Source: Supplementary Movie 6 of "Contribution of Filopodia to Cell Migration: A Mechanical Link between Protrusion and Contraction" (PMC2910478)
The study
The authors film B16F1 mouse melanoma cells carrying pairs of fluorescently tagged actin-binding proteins and follow filopodia at the leading edge as cells migrate. They use "filopodia" broadly for peripheral parallel actin bundles, and call those that move sideways relative to the leading edge "lateral" and the others "stationary".

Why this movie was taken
It is one of a set comparing lateral filopodia in cells with differently shaped lamellipodia; this example has small, irregularly shaped lamellipodia and a narrow transition zone (between lamellipodium and lamella). The cell is untreated, on glass coated with 5 µg/ml laminin. Red is mCherry-actin; green is GFP-myosin II. Single panel, merged colours, widefield fluorescence, 100× oil objective, one image every 30 s. No clock or scale bar is visible.

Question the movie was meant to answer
Where is myosin II relative to lateral filopodia, and what becomes of these filopodia over time?

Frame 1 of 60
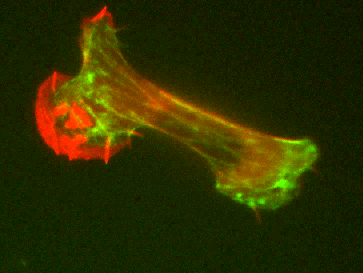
This melanoma cell is polarised, with its protrusive and contractile actin machinery largely separated. In a lamellipodium, Arp2/3-nucleated branched actin typically polymerises against the membrane and flows rearward; further back, in the lamella, myosin II filaments pull actin into contractile bundles. Filopodia are parallel bundles spanning this boundary, and other work shows that they can drift sideways along the edge. The movie asks whether myosin II meets such bundles at their bases, and whether they end up as contractile bundles of the lamella.

Here the cell has built a crescent-shaped lamellipodium, dense in mCherry-actin and nearly free of GFP-myosin II, which begins abruptly behind it, as expected for a narrow transition zone. Several actin bundles cross the crescent; the one nearest the cell body on its lower flank has its root touching myosin II. Bright actin patches behind the crescent are probably ruffles or internal assembly sites, which widefield cannot separate by height. A second, narrower arm carries a small actin-rich tip. Myosin-decorated bundles line the concave sides of the body, suggesting tension, and myosin II accumulates at the opposite end, probably the rear, where a thin fibre trails. One frame cannot show which filopodia are lateral.

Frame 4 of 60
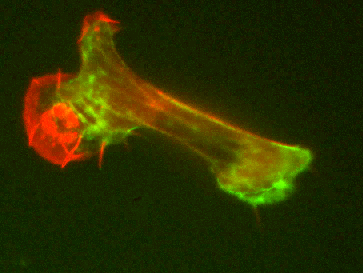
The cell keeps pushing its main lamellipodium forward while withdrawing its rear: over about 90 s the convex actin front advances, and the myosin-rich opposite end pulls in slightly. Protrusion is becoming more local. On the lower flank, the actin sheet on the body side of the filopodium fades, leaving the bundle standing nearly alone with its root still against myosin II. The bundle therefore outlasts the branched network around it, probably because crosslinked filaments turn over more slowly.

New bundles become distinct in the front, including a pair converging at the lower edge; one reaches back toward myosin II. They may have formed by zippering of lamellipodial filaments, or been hidden before in the denser actin. The upper-flank bundle stays rooted near myosin II while the front advances past it, and the narrow arm's tip bundle swings sideways. The internal actin patches, which already surrounded a dark centre, close into a complete ring within about 60 s, fast enough for active assembly or ruffling. No bundle has yet visibly joined the lamella.

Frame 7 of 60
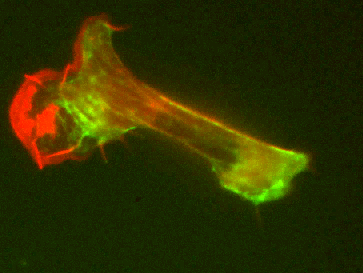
The cell is now turning a filopodium into a candidate contractile bundle. On the lower front, the bundle rooted in myosin II pivots about that root over 90 s until it lies almost parallel to the edge, and GFP-myosin II now marks its inner part. A second bundle drifts sideways along the advancing front and meets it at the lower corner, making it the clearest lateral filopodium so far. Edge flow and expansion probably carry the tips while myosin II anchors or pulls the base; this does not yet prove contraction.

The upper-flank bundle also tilts about its base, toward the narrow arm, where a thin actin band widens along the adjoining side. The solitary lower-flank filopodium loses actin signal, so its persistence was temporary.

The internal actin patch shifts toward the front and merges with it, consistent with a forward-moving actin wave or ruffle. Fine myosin-bearing strands become visible in the area it vacates, either newly assembled or previously masked.

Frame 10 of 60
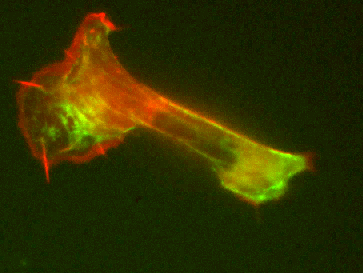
The cell is dismantling its main protrusion and shifting assembly to the flanks. The dense actin at the front, including the merging internal patch, collapses to a thin rim, mostly within 30 s, and the edge then pulls back slightly. Net depolymerisation probably outpaces Arp2/3-driven assembly. mCherry-actin rises in the body meanwhile, so bleaching is unlikely and released actin may be spreading there, though display scaling could contribute. New lamellipodial bands widen along both flanks, and the lower one engulfs the solitary filopodium.

Two front filopodia survive the collapse and now project beyond the edge, as expected of slower-turning bundles. A myosin II cluster appears beside the hooked root of the one at the lower corner.

The two bundles that tilted earlier take another path. The upper-flank one comes to lie along the edge and is left behind the new lamellipodium as a thin, myosin-bearing strand; the lower one shortens, dims and stays as a myosin-linked arc. This is the first visible sign of filopodia entering the lamella, though contraction remains unproven.

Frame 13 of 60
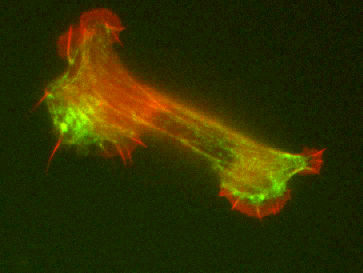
The cell is reversing its polarity. The old front loses its remaining actin rim within 30 s and withdraws, while the former rear, which my earlier notes called probably the rear, spreads two actin-rich fans carrying fine filopodia. GFP-myosin II borders these fans immediately behind, so the transition zone stays narrow. Local Rac–Arp2/3 activation may drive this switch, but neither is labelled.

At the collapsing front, myosin II lines the retreating edge and its cluster condenses into a bright focus at the base of the lower filopodium. That filopodium's root moves inward while its tip hardly shifts, as expected if the tip adheres and contraction pulls the base; both old filopodia now resemble retraction fibres.

On the narrow arm, a new filopodium swings its tip toward the arm's end over 60 s while its myosin-tipped root, joined to a lamellar strand, moves little. This is lateral motion about a myosin-associated base. The lower-flank sheet thins, leaving projecting bundles.

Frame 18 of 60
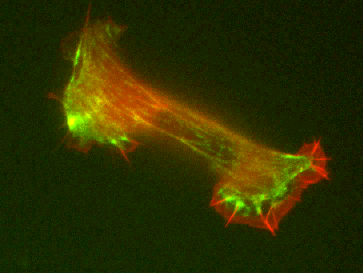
The cell is consolidating its reversed polarity: its two new fans enlarge and join into one continuous lamellipodium, while assembly fades at the old end. Arp2/3-driven growth is the probable engine.

In the new front, myosin II changes from a fairly smooth band into prongs reaching outward along filopodial roots. It probably assembles on, or is retained by, these parallel bundles before the surrounding branched network. Two neighbouring filopodia drift together until their tips meet within about 90 s, then remain as a narrow V. Sideways movement can therefore merge bundles, not just tilt them.

At the old front, the edge draws in around the condensing myosin focus, and both trailing filopodia shrink to faint remnants, so they do not persist as long retraction fibres. Along the narrow arm, the swinging filopodium can be followed in every frame: it rotates on until it lies along the arm's edge, with its tip left projecting as a thin spike. As the lamellipodium around it dims, myosin II at its root brightens to nearly twice its earlier level and extends along its inner part as an edge cable. This is a traceable case of a lateral filopodium becoming part of a myosin-bearing bundle, though contraction is untested.

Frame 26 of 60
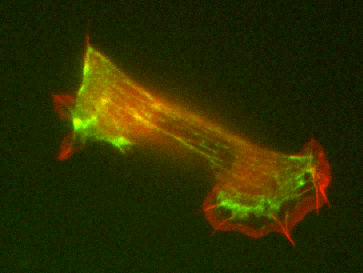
The cell is stabilising its new front and feeding lateral filopodia into the lamella behind it. The lamellipodium broadens over these 4 min, while the myosin prongs merge into a nearly continuous band, so myosin II probably loads first at filopodial roots and then fills in between them.

At the front's outer corner, filopodia that fanned from a myosin-associated root sweep their tips toward the main edge and converge with a neighbour. That neighbour, lying obliquely to the edge, loses its bright outer part and persists as a fainter strand nearly parallel to myosin II strands that appeared beside it. This supports incorporation into the lamella; its contractility is untested. The V noted earlier did not last: it closed into one bundle, and another has since joined it near its tip. The two filopodia on the opposite flank tilt far less, making them relatively stationary.

The old narrow arm retracts to a myosin-lined point, consistent with rear contraction. Small actin flaps still form around the old-front myosin focus, so protrusion there is not fully suppressed.

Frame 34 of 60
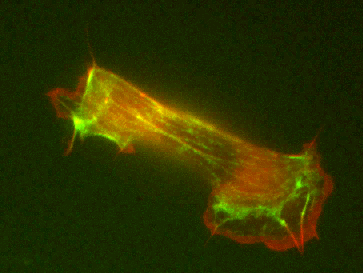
The cell is now loading myosin II into a lateral filopodium from the base outward, strong evidence for its conversion into a lamellar bundle. Over 4 min the leading outer-corner filopodium sweeps along the advancing edge and its tip joins a short bundle that appears in its path, making one long bundle; the filopodium behind it stays separate and fades. The long bundle's tip then meets that of the next filopodium, forming a V. GFP-myosin II rises steadily along the inner half of this bundle over the last 3 min, while mCherry-actin there falls and the outer part stays actin-rich. The neighbour gains a myosin focus at its root, joined by a strand to the lamellar band. Myosin filaments probably assemble or are captured where the surrounding branched actin thins; a faint myosin strand first seen just inside the bundle suggests that strands sliding into line also contribute.

Sideways motion may not be required: a filopodium on the opposite flank barely tilts yet acquires a myosin-bearing root. Its companion, which I called relatively stationary, folds against the edge and disappears.

The old narrow arm withdraws further, leaving a thin retraction fibre, while small flaps persist beside the old-front focus.

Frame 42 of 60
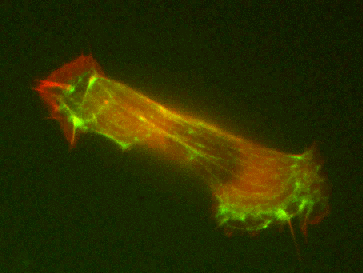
The cell is joining two lateral filopodia into one myosin-bearing strand as the front around them collapses. Their V zips closed from the tips inward: the outer parts fuse into a single stalk whose tip stays almost in place, while the fork moves back toward the body over about 3 min. Bundles that touch at their tips are known to merge like a zipper in fibroblasts (PMC7296148). GFP-myosin II spreads down both inner arms to the fork, and these arms are drawn into a short, curved strand that links the two root foci nearly parallel to the edge. The stalk outside thins into a probable retraction fibre. This is the clearest conversion of lateral filopodia into an arc-like lamellar strand so far. Myosin contraction probably pulls the fork in, though loss of lamellipodial support could contribute.

The front that seemed to be stabilising at frame 26 loses most of its lower lamellipodium within about 60 s; its outer side briefly widens, then collapses too. A thin myosin II line marks the retreating lower edge and draws inward with it.

Protrusion shifts to the opposite end, where the small flap expands into a fan around the older spikes and myosin II fills in behind it, leaving the former edge cable inside the cell. Several actin-rich filopodia appear, then converge into one thick bundle. A myosin focus brightens at its root as they converge, so the filopodia precede strong myosin accumulation here.

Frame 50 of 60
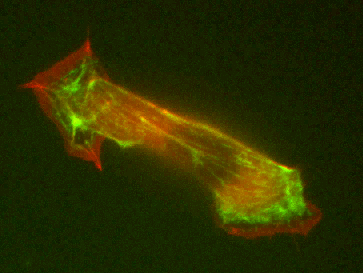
The cell is now protruding at both ends, so the two fronts are competing. The end that had collapsed regrows a smooth lamellipodium along its lower edge, while its outer side draws in. Scattered myosin II clumps there, together with the arc-like strand, consolidate into a dense band behind the new sheet, and the retraction fibre fades almost completely.

At the opposite front, the lamellipodium fills in between filopodia and straightens into taut-looking edges spanning two pointed bundles. The thick bundle keeps its actin-rich tip, but myosin II spreads around its root as the inner actin dims. Myosin strands also extend toward the other bundle, roughly parallel to the edge between them, suggesting arc formation.

The spike rooted in the bright myosin focus is overtaken by the sheet within about 90 s and remains inside as a myosin-bearing strand. It barely tilts, so a bundle can be taken into the lamella without lateral movement. However, its inner part already carried myosin II while it stood free, and it was left when an earlier flap shrank, so it may not represent an ordinary lamellipodial filopodium. A new pointed bundle then forms at that lobe's advancing corner; small myosin II puncta appear near its root over the last minute.

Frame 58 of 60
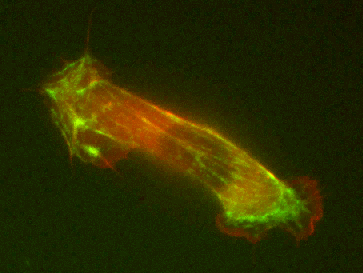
The cell's competition between fronts is, for now, tipping toward the end that had just regrown its lamellipodium. There, actin assembly turns onto the outer flank: a sheet spreads around this previously myosin-bordered edge, while the lower sheet becomes scalloped, thins almost away over about 3 min, and then starts to regrow in the last 30 s. Myosin II prongs again reach into the sheet at the corner, as in the earlier front.

The opposite end first bulges between its two pointed bundles while myosin II extends outward along the inner part of the thick bundle. It then loses most of its lamellipodium gradually and draws inward, and myosin strands now lie almost at its edge. The two pointed bundles lose their actin-rich bases, leaving thin probable retraction fibres, while a myosin strand persists along the edge between their roots. This fits the suggested arc, though contraction and loss of membrane support could both cause the withdrawal.

In the neighbouring lobe, the new pointed bundle shifts its tip toward the cell body as the myosin II puncta near its root grow into a bright focus. Myosin therefore accumulates on this lateral filopodium after it forms. A small sheet also fills the adjoining notch, leaving its myosin-lined edge inside the cell.

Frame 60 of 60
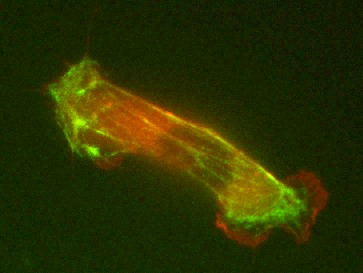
The cell strengthens the regrown front while its opposite end keeps withdrawing, so competition still favours this front when the movie ends. Over 60 s the outer lamellipodium spreads, and the lower sheet continues the regrowth it had just begun, broadening and creeping up the concave flank. Renewed Arp2/3-driven assembly is the likely cause. The notch between the two sheets barely advances, and myosin-bearing strands still reach into it.

At the withdrawing end, the edge between the two old bundles draws inward with its myosin strands, leaving thin fibres outside, as contraction would predict.

In the neighbouring lobe, the pointed bundle shrinks to a faint remnant within 30 s and the edge rounds into a small flap. A myosin strand then runs from the bright focus toward the body, in the direction the filopodium had been swinging. This may be that filopodium, folded inward and loaded with myosin, but its identity is lost between frames. Overall, myosin II gathers at filopodial roots, and some bundles join the lamella while others vanish.

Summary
This melanoma cell pushes its edge out with actin-rich lamellipodia, probably driven by Arp2/3, while myosin II organises actin into bundles close behind. Filopodia span this narrow boundary. The cell starts with one crescent-shaped front, which collapses to a thin rim by 4.5 min. By 6 min the opposite end spreads two fans, which join into a new front by 8.5 min and keep broadening until about 17 min. Filopodia there sweep sideways and merge, and by 16.5 min one long bundle carries myosin II along its inner half and forms a V with its neighbour. The V then zips closed from its tips, and by 20.5 min its inner arms are a short myosin-bearing strand behind a collapsed front, while the first end protrudes again. Both ends protrude at 24.5 min, but by 28.5–29.5 min the first end withdraws while the other spreads. Retreating edges are lined with myosin II, consistent with contraction, although loss of actin support could also explain withdrawal. The cell repeatedly redistributes protrusion between its ends and shows little sustained net advance.

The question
Largely answered for this cell. Myosin II lies mainly at or near the roots of lateral filopodia, while their outer parts remain actin-rich (frames 7, 13, 26, 34). It can spread outward along a bundle (frame 34), and a root focus appears or strengthens after filopodia form (frames 42, 50–58). Fates vary. Some filopodia tilt and become myosin-bearing strands behind the edge (frames 7–10; one followed in every frame from 11 to 18). Two whose tips met fused distally, and their inner arms became a curved strand linking the two root foci (frames 34–42). Others merge, vanish or leave probable retraction fibres (frames 18, 42, 60). Thirty-second intervals sometimes lose a filopodium's identity, and neither contractility nor recruitment mechanism is tested.

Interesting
1. The two ends exchange dominance, with overlap at 24.5 min. They may compete for limited actin, Rac activity or membrane tension. The alternation is clear, but its cause is unknown. Rac biosensors, tension measurements and local photoactivation of Rac at one end could separate these possibilities.

2. A ring of internal actin patches closes, fills in, and merges with the front before the front collapses to a thin rim (0–4.5 min). This could be an actin wave or ruffle that disrupts or exhausts assembly. I am moderately sure of the sequence and unsure of causation. TIRF or confocal imaging with Arp2/3 and membrane markers, repeated across cells, would test it.

3. A spike that barely tilts is overtaken by lamellipodium and remains inside as a myosin-bearing strand (21–24.5 min). Sideways motion may therefore be unnecessary for incorporation. My confidence is low to moderate, because this spike already carried myosin II at its base and was left by a shrinking flap. Faster imaging with fascin and photoactivatable actin would track identity; blebbistatin and laser cutting would test myosin dependence and tension.

